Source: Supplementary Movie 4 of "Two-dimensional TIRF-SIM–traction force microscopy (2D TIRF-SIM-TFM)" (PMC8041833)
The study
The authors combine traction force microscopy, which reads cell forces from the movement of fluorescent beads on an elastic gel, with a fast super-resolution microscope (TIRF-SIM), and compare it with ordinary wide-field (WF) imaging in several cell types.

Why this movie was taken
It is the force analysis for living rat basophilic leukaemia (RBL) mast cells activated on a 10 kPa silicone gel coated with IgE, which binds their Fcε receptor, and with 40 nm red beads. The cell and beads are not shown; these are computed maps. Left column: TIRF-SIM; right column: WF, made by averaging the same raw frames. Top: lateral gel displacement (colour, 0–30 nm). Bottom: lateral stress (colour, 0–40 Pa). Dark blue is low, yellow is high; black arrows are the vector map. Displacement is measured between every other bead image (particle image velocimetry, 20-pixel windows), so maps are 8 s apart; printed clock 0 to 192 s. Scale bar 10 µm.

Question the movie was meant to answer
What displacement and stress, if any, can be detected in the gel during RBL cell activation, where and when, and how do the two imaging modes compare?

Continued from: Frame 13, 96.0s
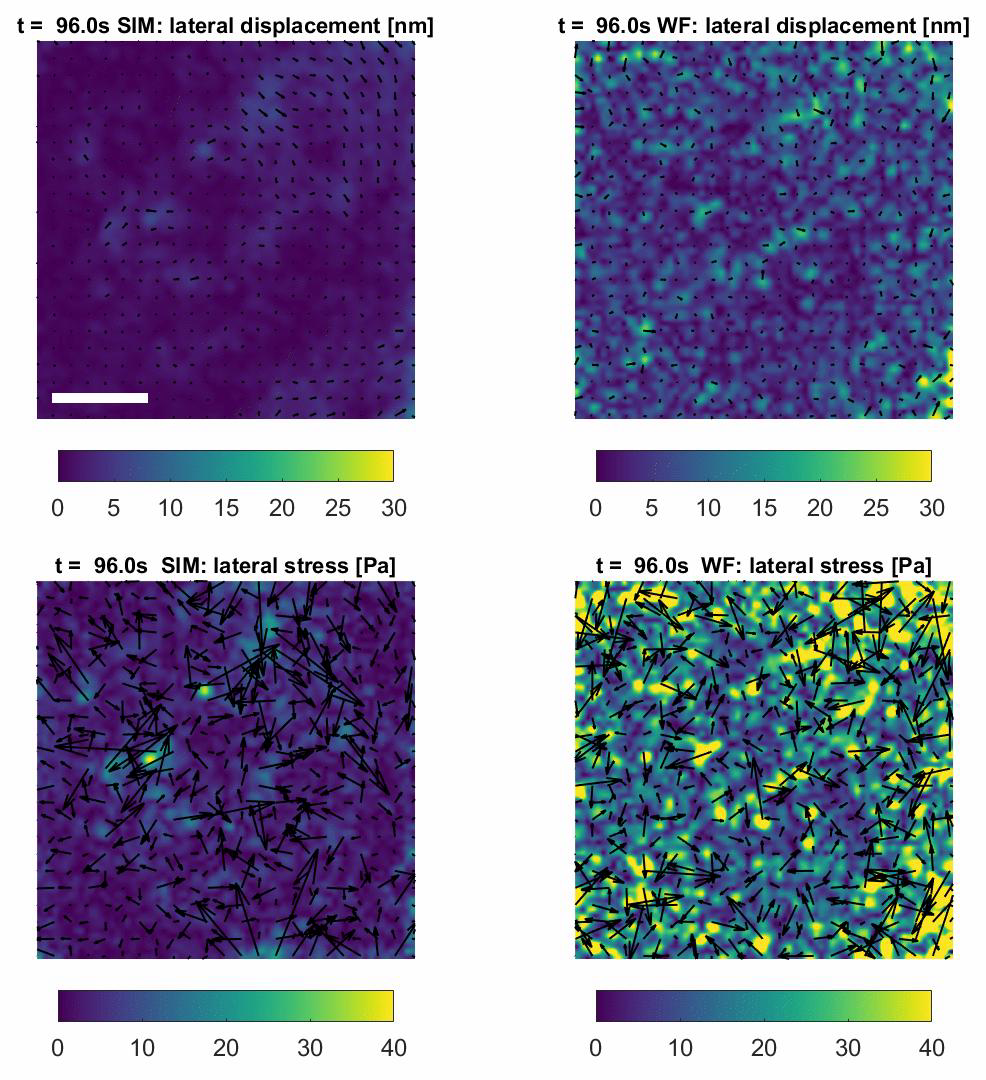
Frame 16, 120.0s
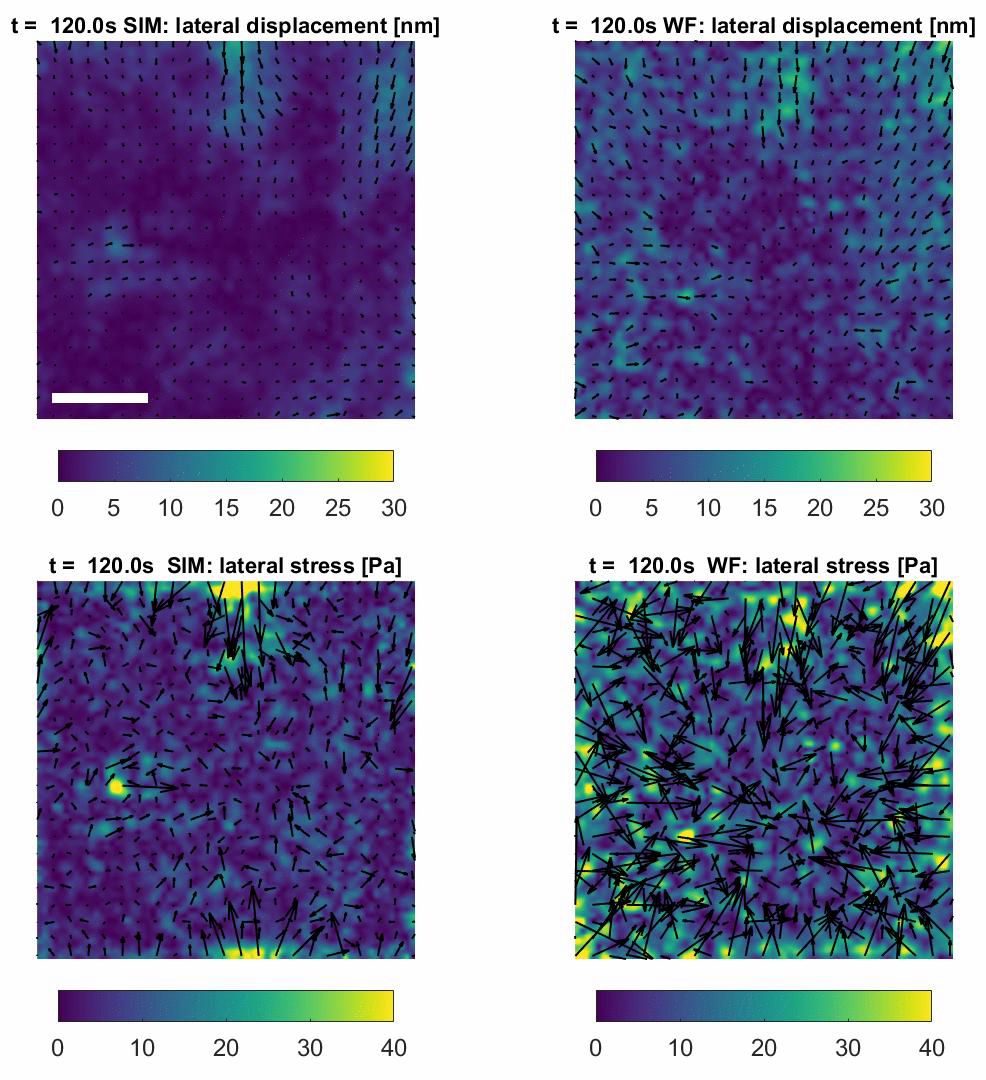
The mast cell renews a local inward pull at its left margin, while the larger movement around it is probably optical. At 104 s, gel at the inner left edge of the actin ring still lies leftward in both modes, continuing the 96 s offset. By 120 s a SIM stress spot near 40 Pa stands under the left lamella, pointing rightward into the cell. It reoccupies the outer site active at 72–88 s, and the gel there is displaced about 10–15 nm rightward in both modes. A contact loaded again by inward actin flow or myosin II would do this, and the inner site opposite still points outward, though more weakly.

From 112 to 120 s, gel at the top moves downward by roughly 10–15 nm in both modes, while WF vectors point rightward on the left and leftward on the right. This resembles contraction, but bare gel beyond the cell moves too: the field shrinks by about 0.1% as the wide-field beads lose sharpness. A focus or magnification change therefore fits better.

SIM's bottom-edge stress sits over nearly still gel, so it is probably the top-edge signal wrapped around by the stress calculation.

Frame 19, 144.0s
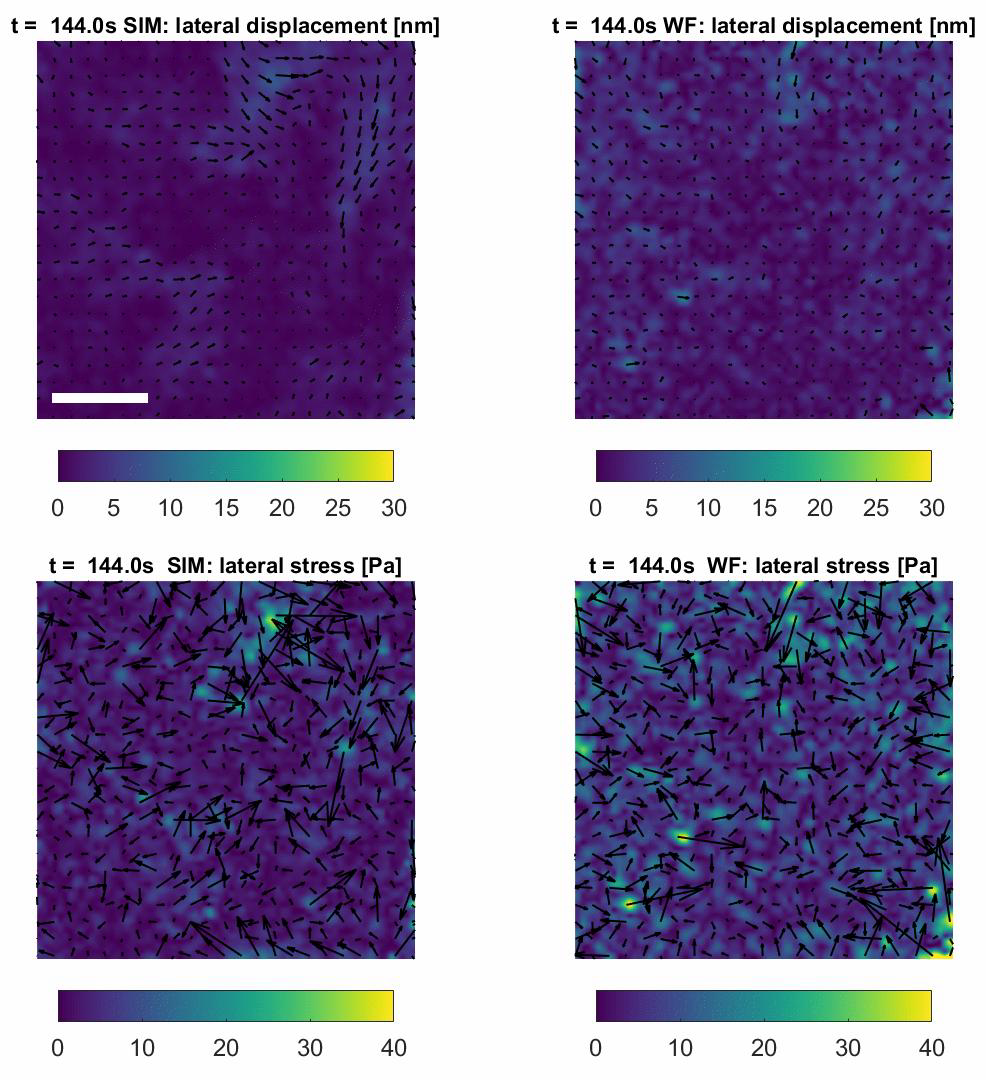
The mast cell shows no convincing whole-cell contraction here. From 120 to 136 s gel along the top keeps moving inward, reaching about 20 nm in SIM and 30 nm in places in WF, then nearly stills in both modes by 144 s. Gel beyond the cell's edge takes part, the whole field appears slightly shrunken, and the motion stops as the wide-field beads regain sharpness, so a focus or magnification change is more likely than traction. The cell's outline, seen in the companion actin movie, does not shrink. SIM's bottom-edge stress widens and vanishes with the top, supporting wraparound.

Real traction, if any, remains local. The SIM stress spot under the left lamella weakens by 128 s and is mostly gone by 136 s, but the gel there stays about 10 nm inward in both modes until 136 s and drops to about 5 nm by 144 s, as a contact easing its pull might. Another spot flashes at upper left at 136 s, then disappears. WF's spot below and left of centre again reaches about 40 Pa, pointing rightward as at 120 s, but without a SIM match a fixed tracking error is more likely.

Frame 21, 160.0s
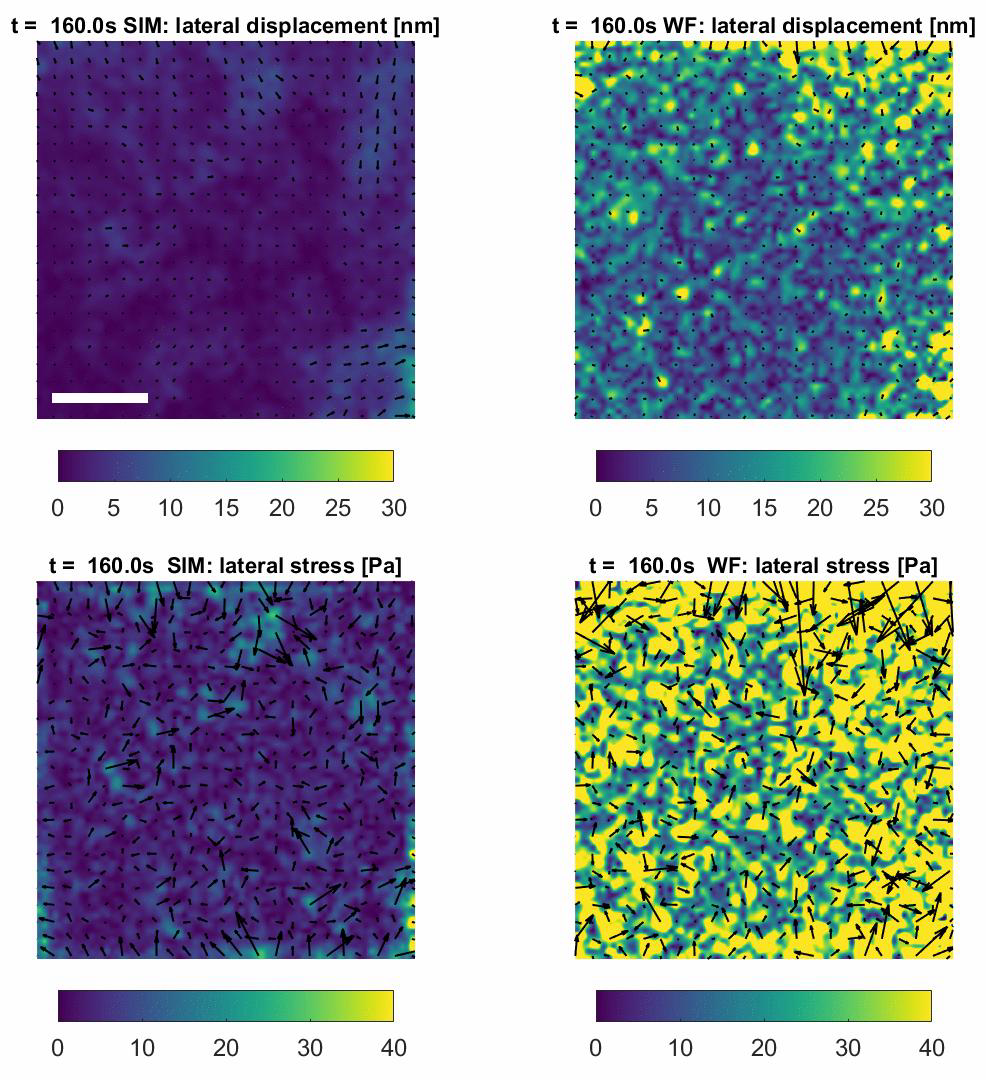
The mast cell shows no strong new contraction; at most, it makes small, brief pulls. The best candidate is at its right edge, where SIM gel moves down and slightly inward by roughly 5–10 nm through 152 s while one stress spot holds its place and brightens to about 25–30 Pa. The companion actin movie places this spot at the cell margin, where actin brightens in a small protrusion at 152 s, so a new edge contact could be pulling there. However, the moving strip extends onto bare gel outside the cell, WF offers only vague support and no opposing pull is clear, so local drift remains possible. By 160 s that spot is gone.

At 160 s WF displacement exceeds 30 nm in many places and stress passes 40 Pa across most of the field, while SIM stays mostly below 10 nm. Real contraction should not vanish from SIM of the same raw frames, so this is WF tracking failure.

WF's spot below and left of centre disappears at 152 s, then returns within that noise, which favours a fixed tracking error. SIM's lower-right outward motion touches the field edge, over gel with no cell, and is equally doubtful.

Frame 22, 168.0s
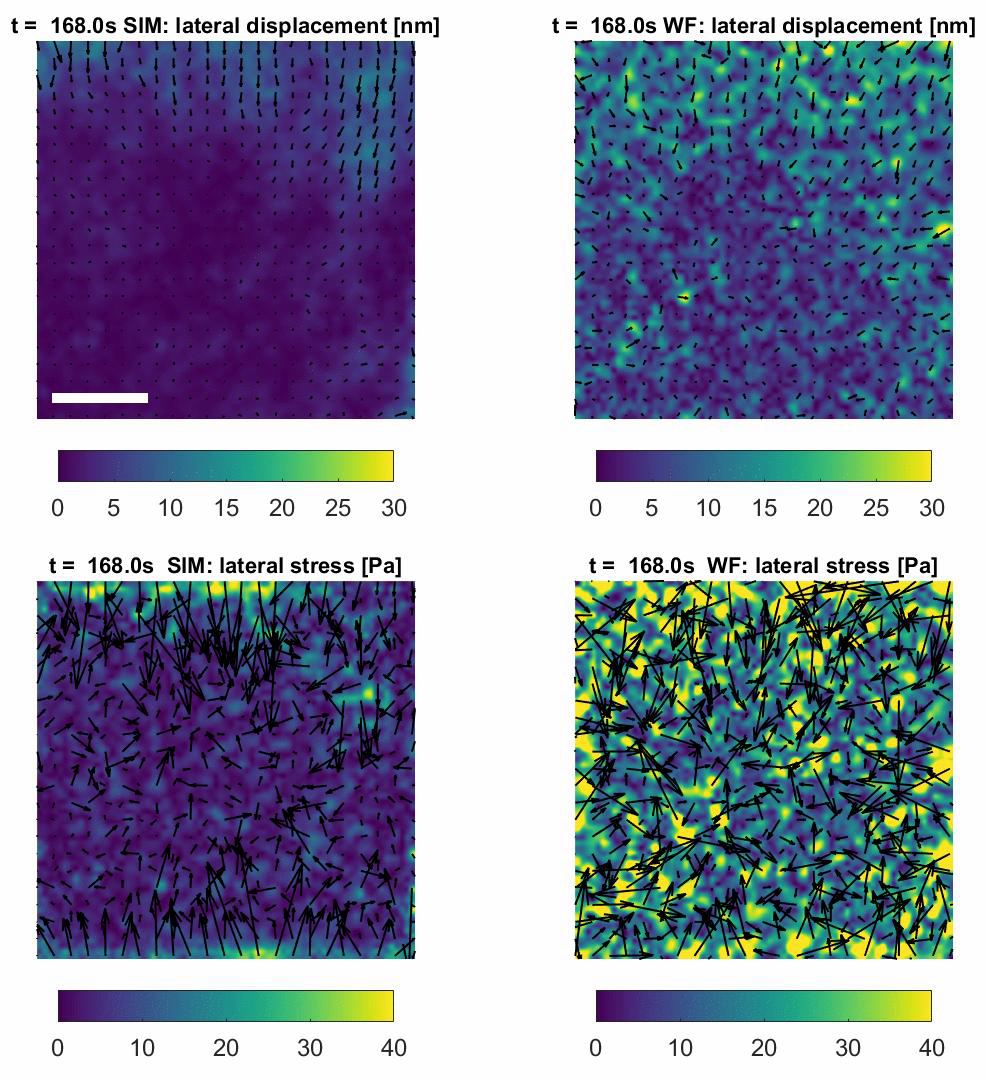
The mast cell probably does not contract as a whole here; the strongest coordinated motion looks like a focus or magnification change. Gel along the top lies downward again in both modes, about 10 nm in SIM, as it did from 120 to 136 s, while the centre and bottom stay nearly still. Bare gel at the field's upper corners moves with it, the field again appears slightly shrunken, and the wide-field beads are less sharp than at 160 s. SIM's upward bottom-edge stress again lies over quiet gel and so is probably wraparound, not an opposing pull.

A SIM stress spot of about 35 Pa appears at upper right within gel moving down by 10–15 nm, and WF gel there also points down. It might be taken for a pulling contact, but it stands about 3 µm outside the cell's edge in the companion actin movie, and several micrometres from the 152 s edge spot. Uneven drift fits better than cell force.

WF noise drops sharply, yet its spot below and left of centre still points rightward without a SIM partner, which keeps tracking error likely.

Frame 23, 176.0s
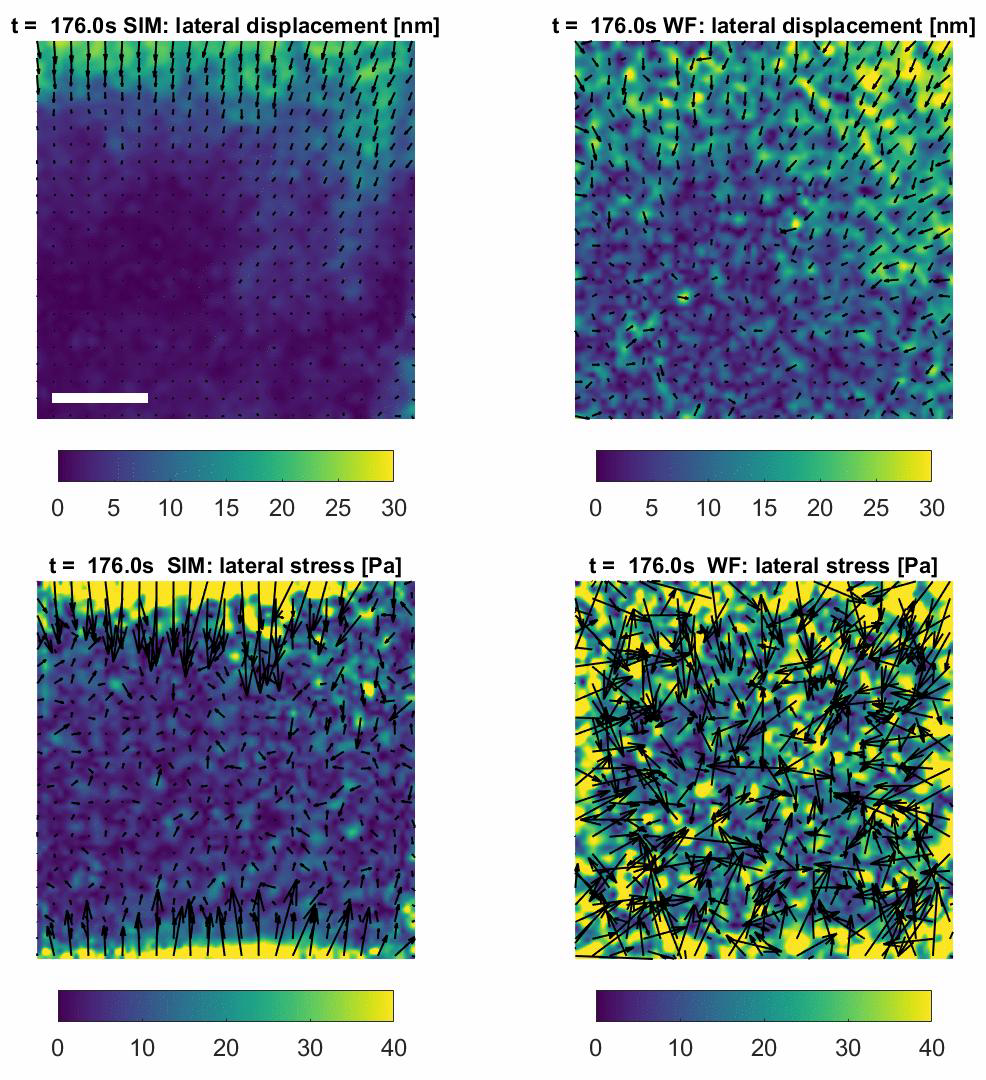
The mast cell still shows no convincing contraction, even though gel movement strengthens sharply over these 8 s. Gel along the top moves downward by about 20–25 nm in SIM, roughly double the last map, and gel at upper right moves down and inward in both modes, reaching 30 nm in WF. Actin pulling on contacts should move gel most beneath the cell and be balanced across it. Here the movement is strongest at the field edge, crosses bare gel on both sides of the cell, and leaves the lower left still. The field as a whole shrinks by about 0.12% while the wide-field beads lose sharpness, so a renewed focus or magnification change explains it better. The cell lies wholly inside the field and its outline does not draw in.

SIM's bottom-edge stress now passes 40 Pa over still gel, strengthening together with the top again, as wraparound would.

The SIM spot at upper right holds its place and brightens slightly, but it lies outside the cell, so it probably belongs to the same disturbance. WF's rightward spot below and left of centre still lacks a SIM partner.

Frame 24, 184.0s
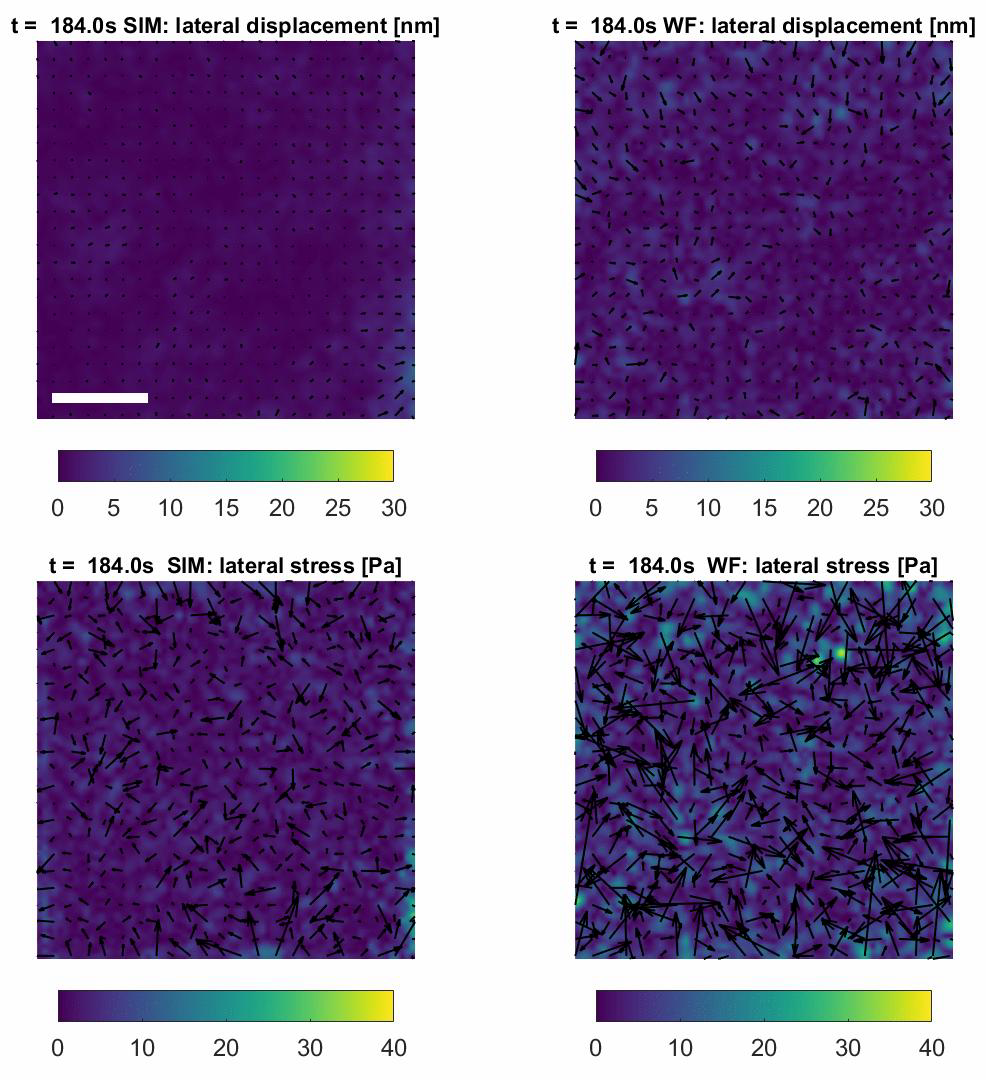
The mast cell makes no pull that rises clearly above the noise in this map, but quiet here does not prove that it is relaxed. SIM gel displacement falls below about 5 nm nearly everywhere, and WF mostly below 10 nm. The map is most likely read against the movie's last bead image, taken about 8 s later, so any tension shared by the two moments cancels out. The contact is still broadly spread in the companion actin movie, with its lamella and bright actin ring in place, so the cell has not visibly detached or drawn in.

The SIM spot at upper right disappears together with the broad downward motion, which fits both belonging to one disturbance. The top and bottom stress bands also vanish together, again as wraparound would. The wide-field beads are sharp again, so a return of focus accounts for the sudden stillness without any cellular event.

WF's spot below and left of centre remains faintly, weakening as the beads sharpen, and two new WF spots at upper right have no SIM partners. All three are probably tracking errors.

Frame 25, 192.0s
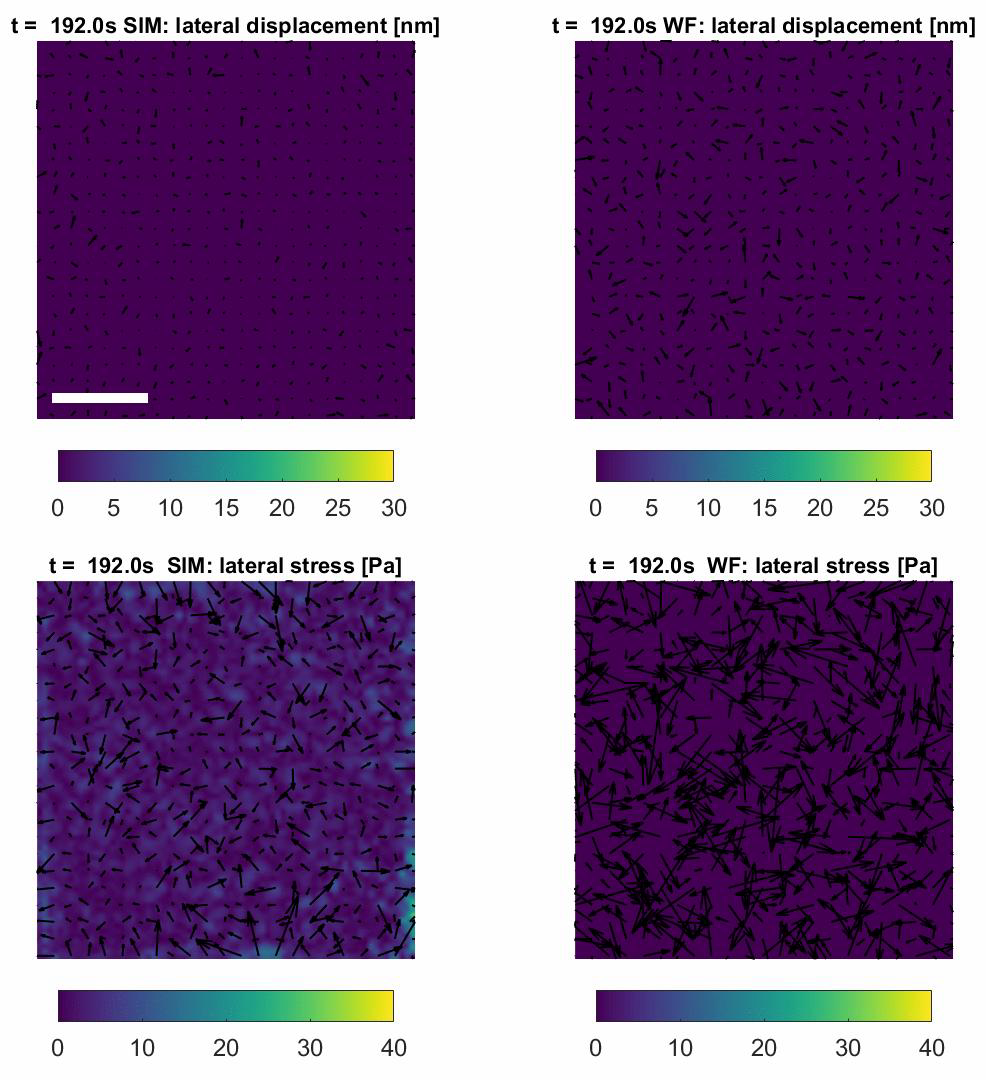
The mast cell's activity cannot be read from this last map, because near-zero gel displacement everywhere is not evidence that it relaxed. Both displacement maps and WF stress drop to a uniform zero, losing even the tracking noise that any two real bead images would give, and their disordered arrows are probably tiny residuals rescaled to be visible. A bead image compared with itself gives this result. Displacements estimated from this cell's bead images also match the earlier maps better when measured against this last image than against the next one, so it most likely served as the reference. SIM stress repeats the 184 s pattern and was not updated; the authors' companion overlay shows it at zero too.

The cell is still spread with its actin ring in place, so the reference is not a force-free gel: the maps show changes in pull relative to this moment, not total traction.

Across the movie, offsets of about 10–15 nm under the cell pointed inward at upper left and below the ring, then across the ring's left side. They faded gradually, which suggests weak tension declining, but without a cell-free reference or a receptor-blocked control, no traction was tied securely to activation.

